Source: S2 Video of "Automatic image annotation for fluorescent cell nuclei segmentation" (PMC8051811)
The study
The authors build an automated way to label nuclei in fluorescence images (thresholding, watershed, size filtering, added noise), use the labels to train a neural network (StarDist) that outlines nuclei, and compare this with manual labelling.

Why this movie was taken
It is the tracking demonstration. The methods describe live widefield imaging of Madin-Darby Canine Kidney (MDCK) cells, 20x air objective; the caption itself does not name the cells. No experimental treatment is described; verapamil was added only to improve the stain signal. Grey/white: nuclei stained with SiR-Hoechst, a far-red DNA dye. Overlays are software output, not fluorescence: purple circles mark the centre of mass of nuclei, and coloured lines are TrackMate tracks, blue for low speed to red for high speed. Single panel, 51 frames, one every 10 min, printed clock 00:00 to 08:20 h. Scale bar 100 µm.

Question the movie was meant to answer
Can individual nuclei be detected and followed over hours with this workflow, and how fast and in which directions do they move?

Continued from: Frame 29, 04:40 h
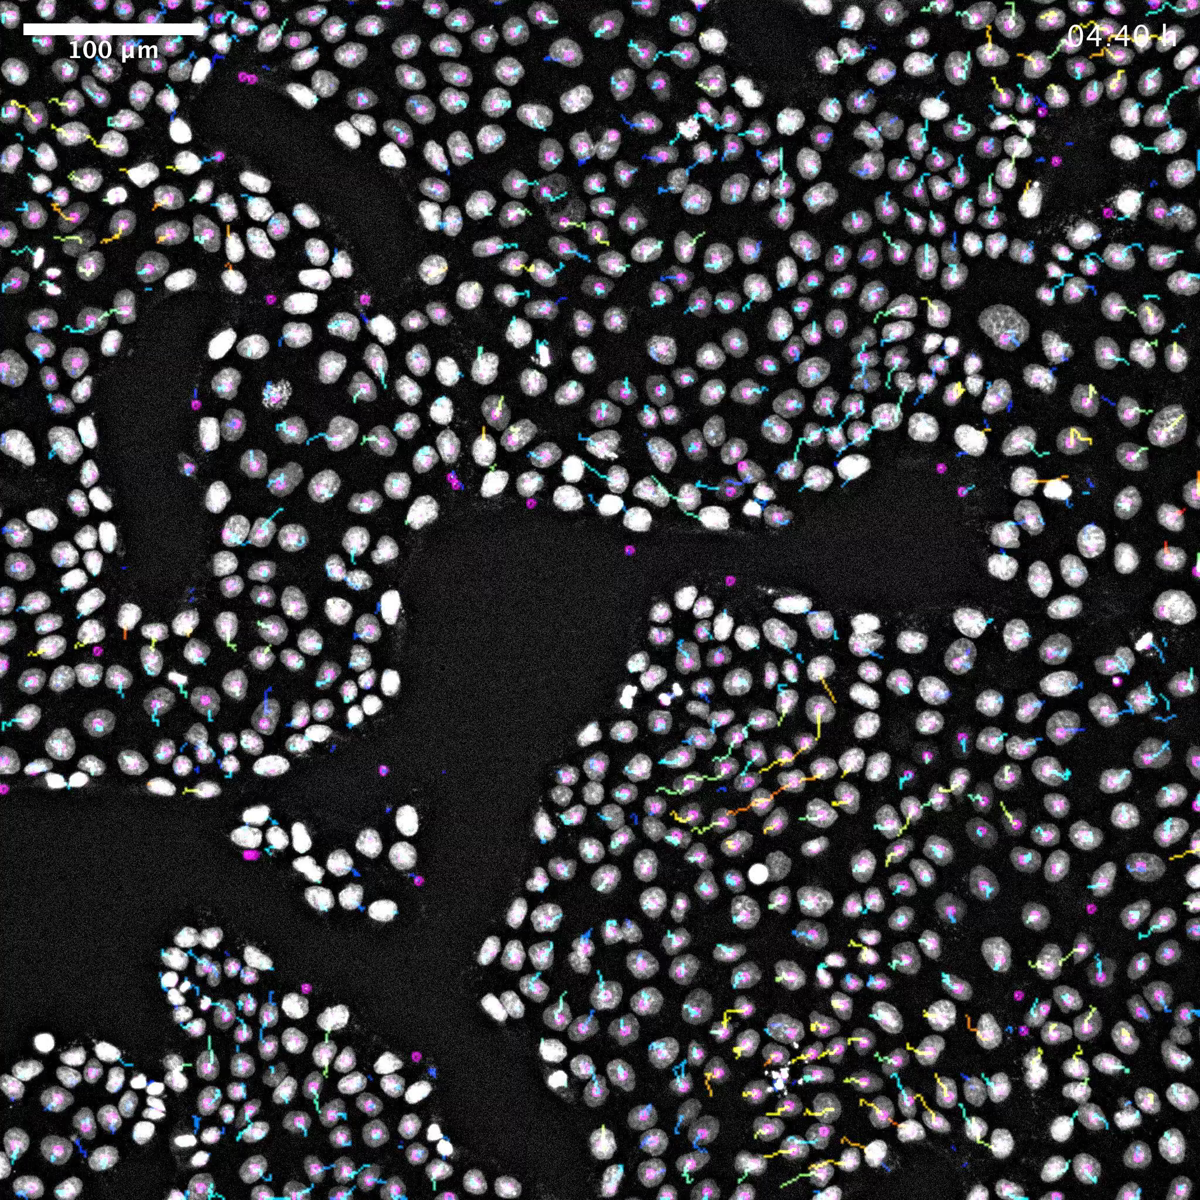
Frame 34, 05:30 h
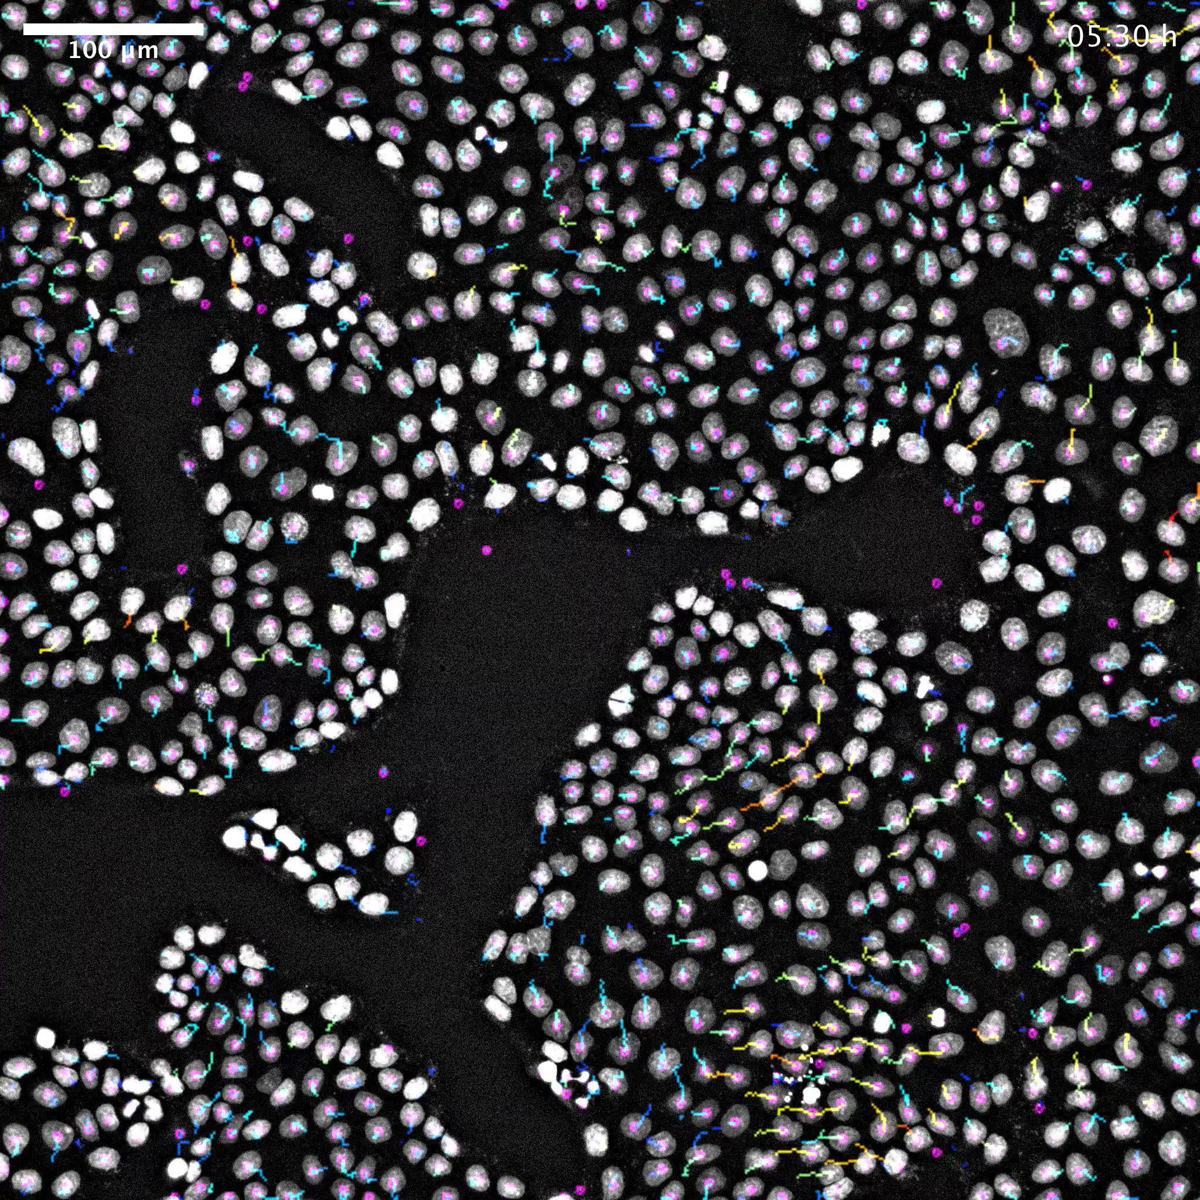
The epithelium is losing a cell while others keep dividing. The doubtful bright cluster low in the packed region now reads as probable apoptosis: since 04:10 its chromatin has broken into small, dense pieces, and from 04:50 they surround a larger compact mass instead of forming a plate or two daughters. Fast, largely parallel tracks run past it. They do not converge on it, so this death alone is unlikely to be driving the regional flow.

Beside the giants, the margin that had retreated and stalled now edges back about 5-10 µm toward the gap. Renewed crawling, or relaxation of pulling from behind, could cause this reversal. In that margin one cell condenses its chromosomes by 05:20 and compacts them by 05:30. Across the gap another becomes coarsely speckled, probably in prophase, while a cell deep in the neighbouring island has two separated chromatin masses, consistent with anaphase.

The daughters of the first giant remain two distinct nuclei, still noticeably larger than their neighbours. The net-textured giant nucleus remains uncondensed, so its texture has not yet led to mitosis. The smooth round body persists, and the central channel and lower left gap remain open.

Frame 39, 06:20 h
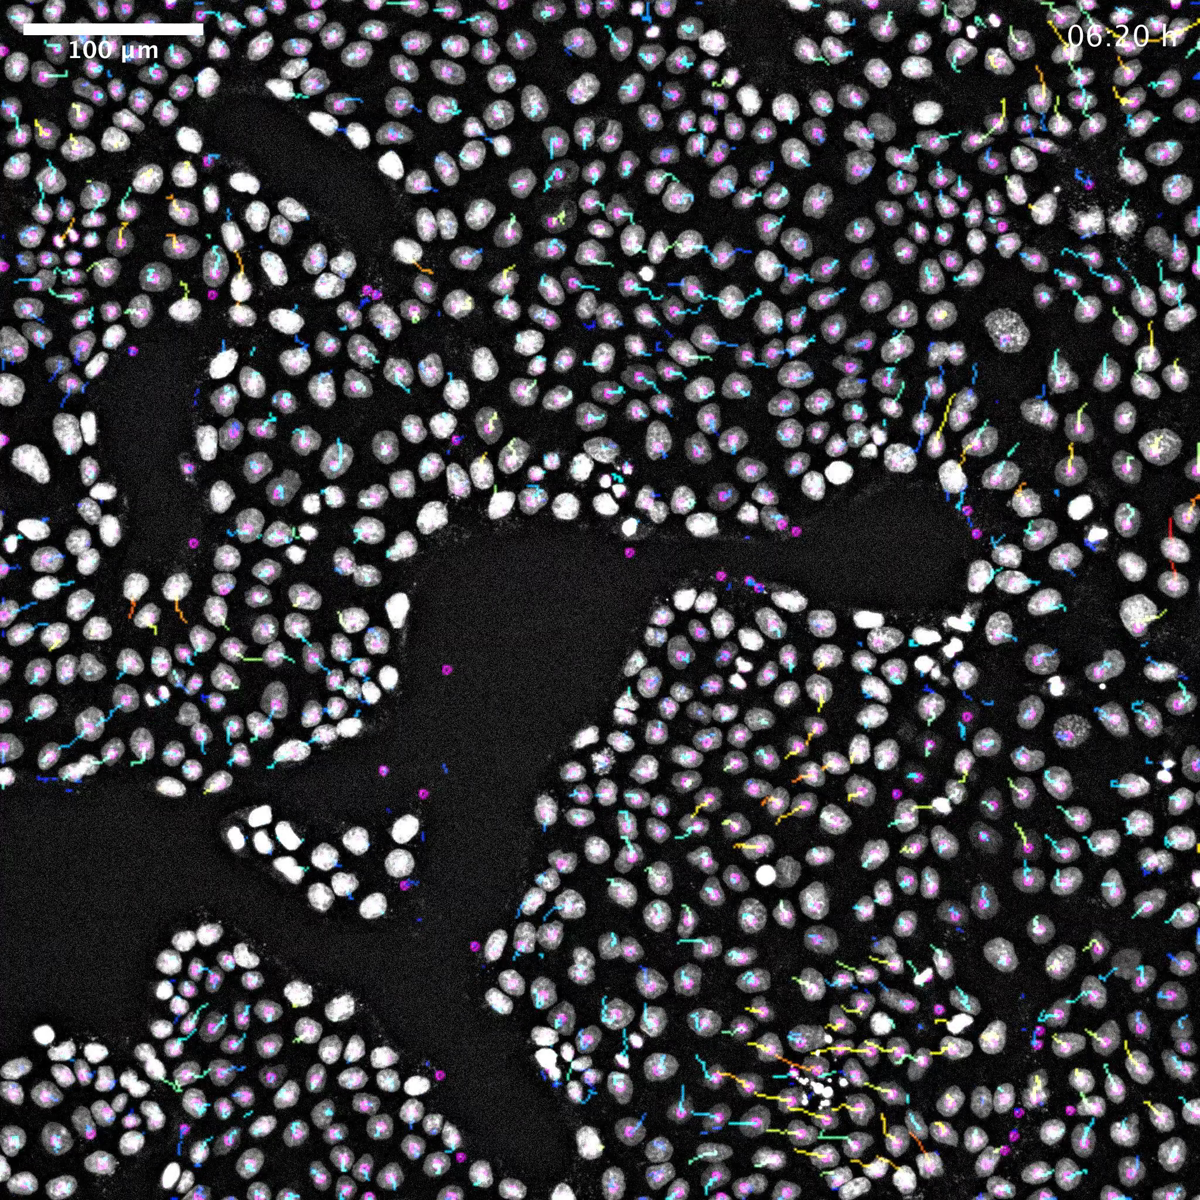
The margin beside the giants keeps advancing: its nuclei move about 5 µm on average, and up to 15 µm, farther into the end of the gap, leaving aligned tracks. The recovery from its earlier retreat is thus sustained, probably by renewed crawling. The upper-left and curved gaps lose about a fifth or more of their area, while the central channel and lower left gap stay open.

Mitosis continues around that gap. The condensed cell in the advancing margin remains compact until 05:50, then shows two small masses at 06:00, completing chromosome segregation. The speckled cell across the gap compacts by 05:40, confirming prophase, but stays condensed through 06:10; bright neighbours obscure its outcome. Beyond the gap's end, a granular nucleus condenses by 05:50 and becomes plate-like. The net-textured giant nucleus is now rounder and more coarsely granular, so mitotic entry is possible again, though it has not compacted.

Another cell is probably lost in the upper island: a dim nucleus becomes clumped at 05:40, breaks into bright pieces at 05:50 and rounds into one dense body with a small fragment by 06:00, with no plate or daughters. The earlier apoptotic fragments persist without being cleared from view, and the smooth round body is unchanged.

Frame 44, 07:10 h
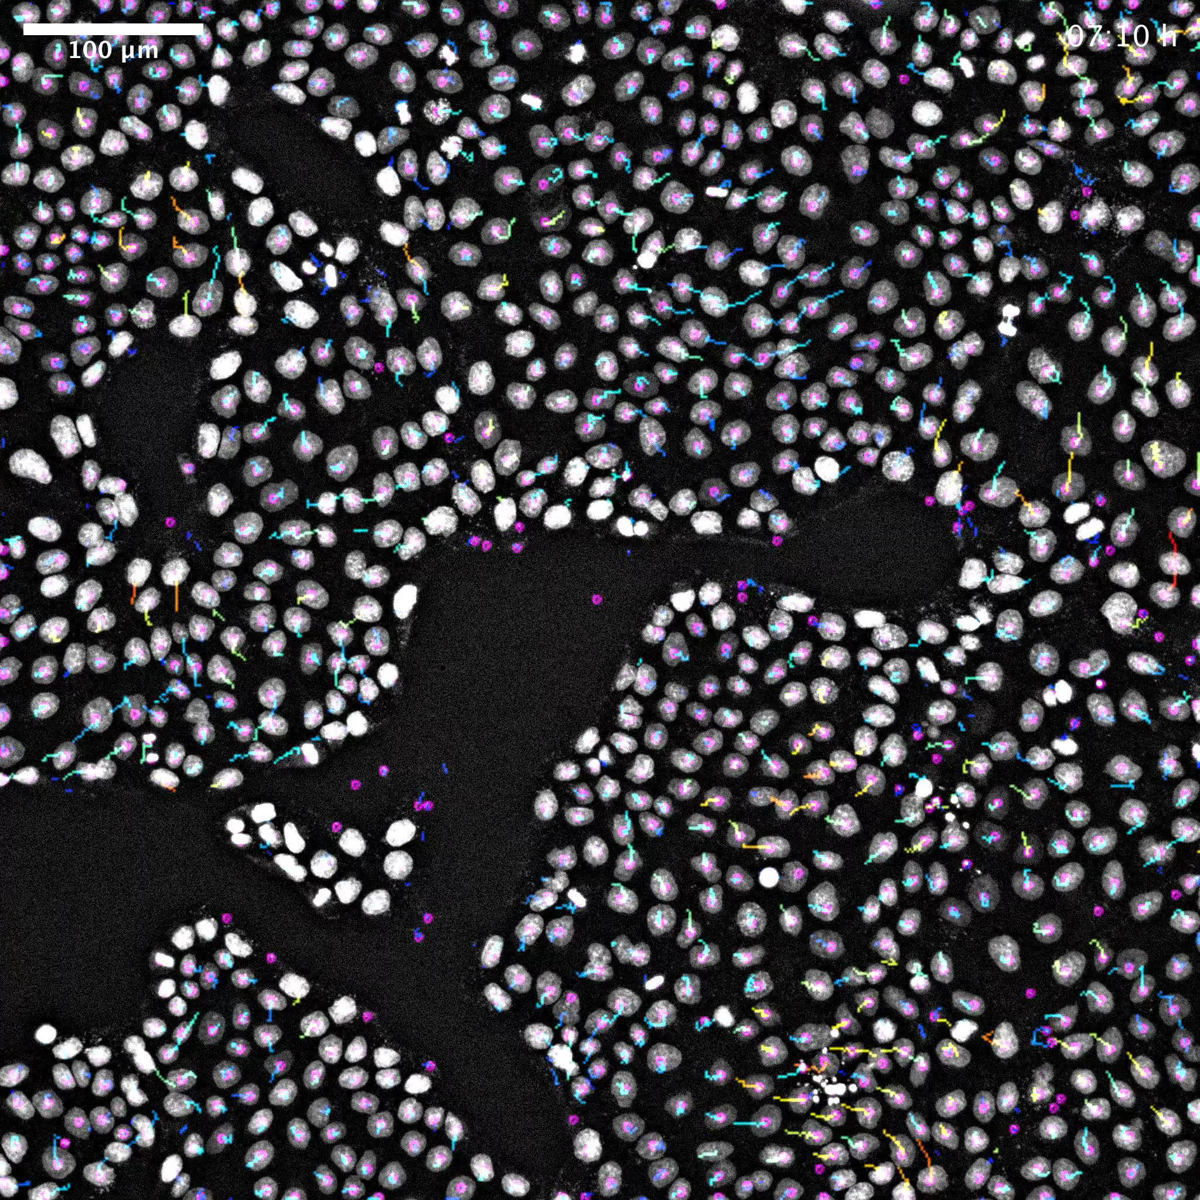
Mitosis now includes the second giant cell, settling the doubts about its net-like texture. Its coarse chromatin compacts by 06:30, forms a plate by 06:40-07:00, and at 07:10 appears as two closely set masses lying across the former plate axis. That geometry is a bipolar anaphase, as in the first giant; their apparent connection could be a chromatin bridge or simply incomplete separation.

Below the giants, the cell that condensed by 05:50 does not visibly split: from 06:40 its chromatin swells as a single bar beside an already bright nucleus, and together they resemble a separating pair. It may have left mitosis without dividing, although a hidden sister is possible. Rosettes and plates appear across the upper island, so proliferation remains widespread.

Loss accompanies this growth: in the packed region, a nucleus condenses at 06:20 and sheds small pieces by 06:30-06:40, leaving a large dense body among fragments, consistent with another apoptosis. Beside the upper-left gap, condensed chromatin becomes several masses, but abnormal or neighbouring divisions could explain it as well as death.

The margin near the giants has stopped advancing, while the curved gap keeps shrinking and a small gap in the upper island has closed. The smooth round body is unchanged.

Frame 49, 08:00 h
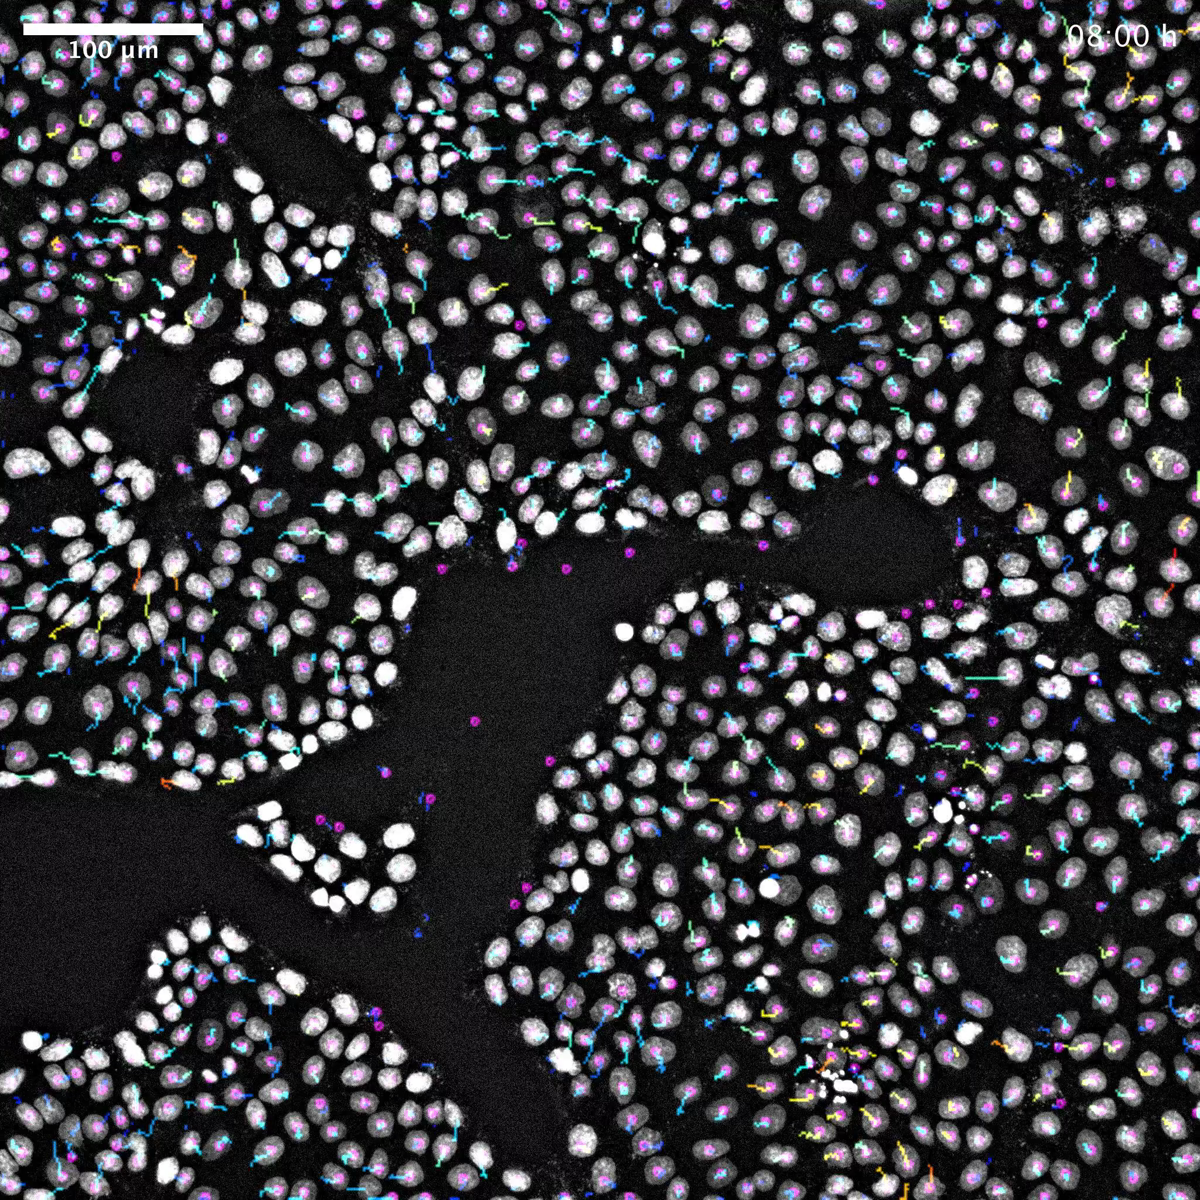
The epithelium is adding cells in local bursts. Beside the upper-left gap, the chromatin masses that could not be classified at 07:10 resolve into four compact, persistent nuclei: one cell splits at 07:10 and its neighbour at 07:20, so these are adjacent divisions rather than death. Across that gap, plates and rosettes give way to a patch of small, closely set daughter nuclei by 07:40. The cells nearby probably entered mitosis independently, since nothing here shows a shared trigger. The second giant also finishes: its masses are fully apart by 07:20 and lie as two distinct, enlarging nuclei about 15 µm apart at 08:00, so both giants have segregated their chromosomes into two nuclei.

Cells narrow the curved gap, mainly from its lower left, where nuclei move roughly 10-15 µm toward it along aligned tracks and meet across its lower part, halving its length. Crawling into free space and crowding behind could both contribute. The central channel and lower left gap remain open.

Loss continues: the dying cell in the packed region keeps a dense body among small pieces, and in the upper island the dense body that rounded up around 06:00 is now ringed by fragments. Smooth round bodies also show in the open gaps for single frames at 07:40, 07:50 and 08:00, as loose dead cells drifting past would.

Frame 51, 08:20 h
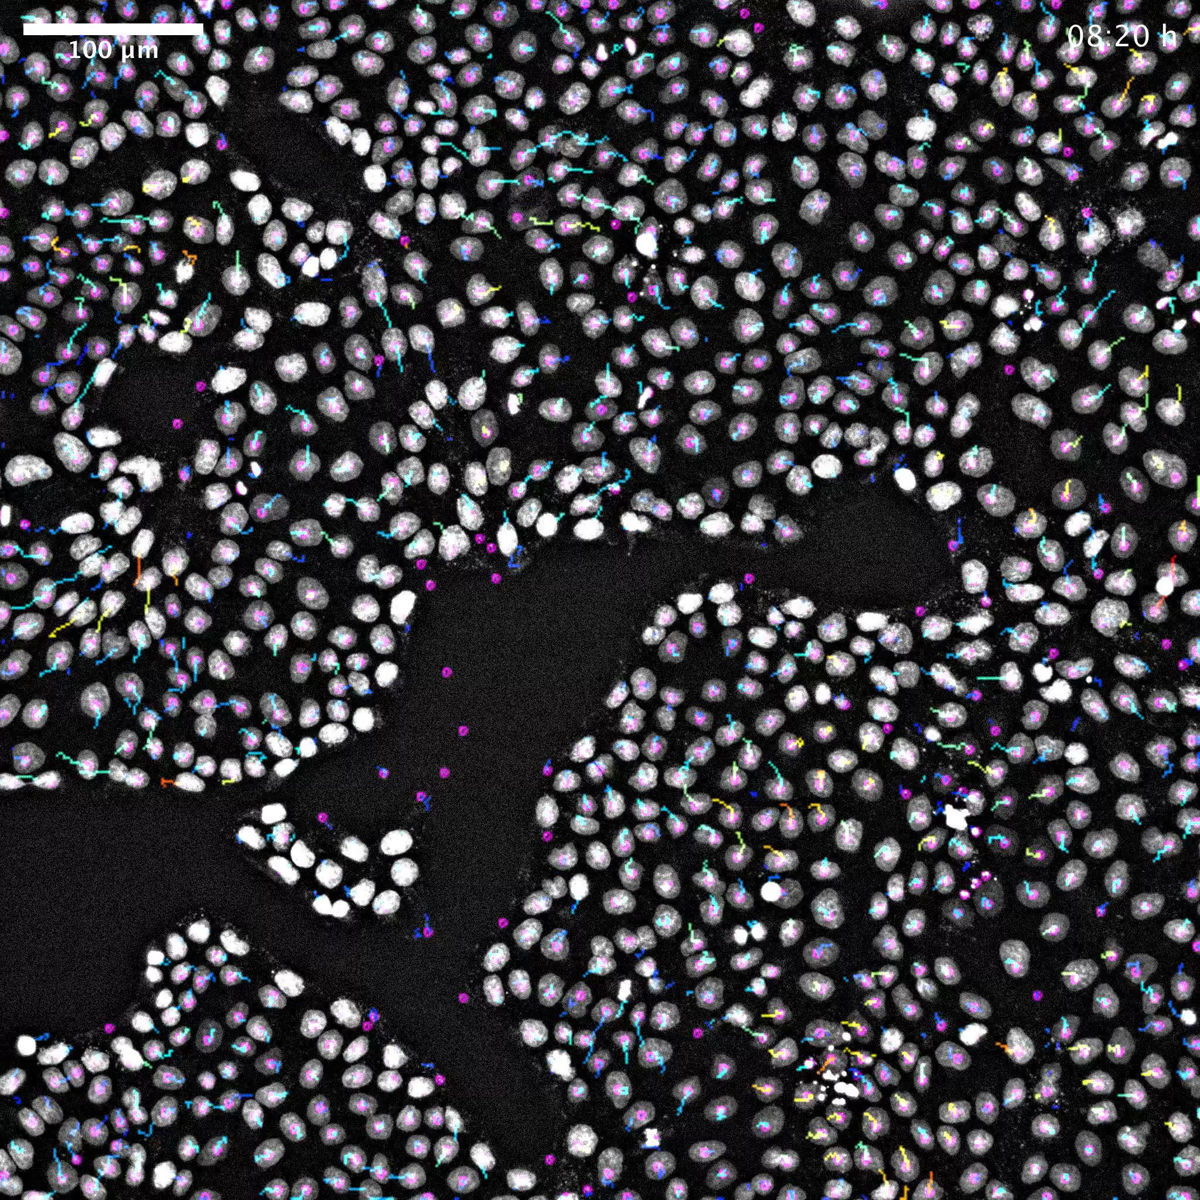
The epithelium ends the movie still dividing, losing occasional cells and shuffling locally. Right of the curved gap, a plate holds through 08:10 and becomes two separate masses by 08:20, so its sister chromosomes have segregated. Near the edge of the packed island, a rosette present at 08:00 aligns into a compact plate by 08:20, as expected when spindle fibres capture chromosomes. The second giant's two daughter nuclei stay distinct, about 18 µm apart.

In the upper island, a small nucleus beside those daughters turns patchy at 08:00 and becomes a cluster of small pieces by 08:10, probably a fourth apoptosis. In the packed region, the dying cell's dense body becomes lobed, while the smooth round body has stayed unchanged for about seven and a half hours, as a loose dead cell on the layer would.

The bright body at the edge of the central channel at 08:00 is absent at both 07:50 and 08:10, so it was probably a floating cell passing through; another lands over two nuclei at 08:20. Over eight hours the cell-free area falls by about half while nuclei increase by about a quarter and density rises only slightly. Division has thus gone mainly into covering new ground, helped by spreading and drift, although the central channel and lower left gap remain open.

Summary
The cells, presumably MDCK, form a subconfluent epithelium whose coverage depends on division, death, crawling and neighbour coupling. In other work, E-cadherin junctions transmit force between such cells; here only DNA is visible, so that mechanism is inferred. Groups of neighbours several rows deep share headings, but different groups keep different ones. Division recurs throughout: nuclei rise by about a quarter, from roughly 740 to 920, while cell-free area falls by about half, so density inside the islands rises only slightly and growth goes mainly into spreading. Two giant, probably polyploid, cells enter mitosis, at 03:00 and 06:20-06:30, and each yields two separate nuclei within about 50 minutes. Probable apoptosis begins at 04:10 and 06:20 in the packed region, and around 05:40 and 08:00 in the upper island. The margin beside the giants retreats before 03:50, readvances from 04:40 to 06:20, then stops.

The gaps shrink unequally: the curved left gap shortens from about 215 to 60 µm, the upper-left gap loses over three quarters of its area and two small gaps close, while the central channel loses only about a quarter and the lower left gap about a tenth.

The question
Partly. Many nuclei are detected and carry tracks at 03:00, 04:40, 07:10 and 08:20, so the workflow follows many cells for part of the movie. Net displacement is typically about 5 µm per hour, below about 13 µm for 95% of nuclei and rarely above 15. Headings are shared locally but not across the field: nuclei within 25 µm tend to point the same way, whereas distant pairs are unrelated, and at 04:40 fast, nearly parallel tracks cross the packed island. Stage shifts of 1-2 µm between frames move all nuclei together and add to apparent speed, and the track colours have no scale. Marks in empty gaps (00:00, 08:20) are false detections, marks are hard to see on bright edge nuclei, and continuous identity or lineage through division is not demonstrated.

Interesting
1. *Giant cells divide their chromosomes in two, while some ordinary cells may not.* Both giants form a plate and two similar nuclei, although tetraploid cells in other work often divide multipolarly (PMC11287020). Two smaller cells near the end of the wide gap condense, at 02:50 and 05:50, then swell again as single nuclei. Segregation in the giants is clear; cytokinesis, chromosome balance and the failed divisions are not. Label tubulin, centrosomes and membranes, and measure DNA content.

2. *Enclosed, narrow gaps close while the wide channel persists.* They might close by crawling, crowding or contraction of an actin cable around the rim; in other epithelia, edge curvature selects between crawling and cable (PMC12527913). The pattern is clear, the cause unknown. Image actin and myosin in gaps of controlled size and shape, cut the rim by laser, and block division.

3. *Dense chromatin lingers.* The first fragmented cluster stays visible for over four hours, suggesting slow clearance. A smooth round body stays for about seven and a half, but it appeared at 00:50 without a condensing precursor, so it is probably a loose dead cell that landed on the layer. Persistence is clear; the state is not. Use caspase and membrane reporters with z-stacks, plus cells without dye or verapamil, since SiR-Hoechst can itself damage DNA and delay the cell cycle (PMC5962532).

